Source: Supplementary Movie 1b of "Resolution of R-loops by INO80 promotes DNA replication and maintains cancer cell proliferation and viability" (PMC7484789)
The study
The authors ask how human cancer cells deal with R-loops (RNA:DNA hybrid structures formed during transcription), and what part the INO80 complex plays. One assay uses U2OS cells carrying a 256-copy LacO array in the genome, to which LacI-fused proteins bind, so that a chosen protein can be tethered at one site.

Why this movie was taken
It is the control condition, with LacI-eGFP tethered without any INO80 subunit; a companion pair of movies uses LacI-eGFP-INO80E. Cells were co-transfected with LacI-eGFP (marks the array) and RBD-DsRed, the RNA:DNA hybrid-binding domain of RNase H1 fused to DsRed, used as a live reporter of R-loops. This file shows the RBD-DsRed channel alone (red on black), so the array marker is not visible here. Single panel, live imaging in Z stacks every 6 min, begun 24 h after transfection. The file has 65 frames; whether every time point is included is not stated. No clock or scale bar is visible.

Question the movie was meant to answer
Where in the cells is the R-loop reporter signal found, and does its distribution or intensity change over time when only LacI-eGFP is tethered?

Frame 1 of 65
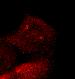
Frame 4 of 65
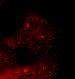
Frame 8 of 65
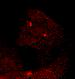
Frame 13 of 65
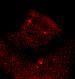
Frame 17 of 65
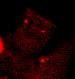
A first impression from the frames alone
The R-loop reporter marks the LacO array for the whole movie when only LacI-eGFP is tethered. Seen: a compact RBD-DsRed spot recurs in the sampled frames from first to last, at the position of the LacI-eGFP focus in Movie 1a. Known: hybrids are normally removed quickly, and dense LacI arrays can obstruct polymerases and replication forks. Inference: LacI binding may itself create or stabilise hybrids, or the array may be transcribed, so the control would not be an R-loop-free baseline. According to the earlier notes, the focus is much weaker in the INO80E companion. That would fit removal of an existing signal, but it is one cell per condition. Binding of the tetrameric reporter to the array without hybrids is still possible.

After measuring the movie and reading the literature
R-loop reporter marks the control array throughout
In the one control cell filmed, the R-loop reporter sits on the tagged DNA array in every frame, as the paper already shows; the movie cannot say whether the array's bound protein causes this, or whether real RNA:DNA hybrids are there.

What cannot be tested comes first. No movie or figure shows the array without LacI, and no binding-dead reporter or DsRed-alone control was found. So neither the cause of the focus nor the reporter's specificity can be settled here. Everything below concerns one control cell and one INO80E cell.

The observation is right. I located the array by its LacI-eGFP in Movie 1a and read the separate red-only file there. Red exceeds its surroundings in 65 of 65 frames, by 85 grey levels on average, and beats 95% of random places in the cell in 64. It follows the moving array: positions borrowed from 20 frames away show nothing. Red contrast does not decline, though its ratio to background falls mildly.

Plain eGFP leakage is unlikely. Green objects elsewhere have almost no red; even after allowing for green saturation, leakage of about 43% would be needed. Frame-to-frame changes do not correlate, although levels do. In Fig. 7f the red often extends below the green.

Some measurements weaken the wider reading. A second red spot with almost no GFP persists in the same cell and outshines the array in 5 frames. The INO80E cell is weaker by contrast (31 grey levels, never above the 95th percentile of its cell), but its signal rises over time, and its raw red/green ratio ends level with the control (0.68 against 0.65). Its blotchy background also lowers sensitivity. These two cells do not establish removal by INO80E.

The paper already says what the reader noticed. It reports that the LacI-bound array is enriched in R-loops by S9.6, that RBD-DsRed 'also accumulated at the LacO locus', and that tethered RNase H1 or INO80E lowers S9.6 there (Fig. 7b,c,e,f). Its assay relies on a starting signal. It cites the array as a site of replication stress. The control was never offered as hybrid-free.

Real hybrids remain the best explanation, about 60%. The main support is the RNase H1 tethering result, a different probe in fixed cells; the S9.6 spot in the example control is faint. Hybrid-independent retention of the DsRed reporter is the chief rival, about 30%: reviewers asked for dead RNase H1, which was cloned but not finished, and a later study found a single binding domain diffuse and nucleolar rather than focal in U2OS. LacI as the cause is untested; residual transcription or repeat-induced replication stress would do as well. The finding is real, but already in the source paper.

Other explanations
1. Hybrid-independent retention of the reporter (avidity of a DsRed fusion, stickiness, other nucleic acids). About 30%. For: red spot without GFP in the control cell and large red bodies in the INO80E cell; single-HBD GFP was diffuse and nucleolar, not focal, in U2OS. Against: lower S9.6 with tethered RNase H1 (a different probe, fixed cells).
2. Bleed-through from eGFP alone. About 5%. Against: needs about 43% leakage, while green objects elsewhere show near zero. For: level correlation and display saturation; gains may differ between the two conditions' files.
3. Other or mixed causes, about 5%.
Within the hybrid explanation, residual transcription of the transgene or replication stress at the repeats, independent of LacI, competes with LacI as the cause and cannot be separated here.
The INO80E difference may be cell-to-cell variation: one cell each, with a brighter, blotchier background in the INO80E cell. A simulated control-strength focus there has median rank 0.95 against 0.81 for the real one, so sensitivity is reduced.

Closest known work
PMC7484789 (opened; source): the same finding in the same cell, plus S9.6 in fixed cells. Left as new: only the untested suggestion that LacI itself causes the hybrids. PMC10639055 (opened in passages; RHINO): nearest other paper; live hybrid reporter in U2OS, including a transcribed reporter array tagged by rtTA, with binding-dead mutants that lose foci; differs in reporter and locus (no LacI-occupied LacO described in the passages read) and has the specificity controls missing here. Abstracts only, not opened: PMC4132739, PMC6593788, PMC5477534 (LacI as obstacle to RNA polymerase; no hybrids in the abstracts) and PMC7826275 (dCas9 on a yeast repeat array impedes forks).

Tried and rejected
Bleed-through alone: two green-object tests and a desaturating fit. Chance overlap: random points and time-shifted positions. Splices or bleaching: no frame-difference jumps, no loss of red difference. File misregistration: none. Steady accumulation as in Fig. 7g: background-corrected red/green rises in 50% of steps, mean log2 change 0.02 (paper: 70-75% positive); against that, last over first frame is log2 1.40, driven by a weak frame 1, and the linear mean fold change is 1.056. One 8-bit, saturated, 65-frame clip cannot refute the five-cell quantification. Searches for LacO/LacI with hybrids found only the source.

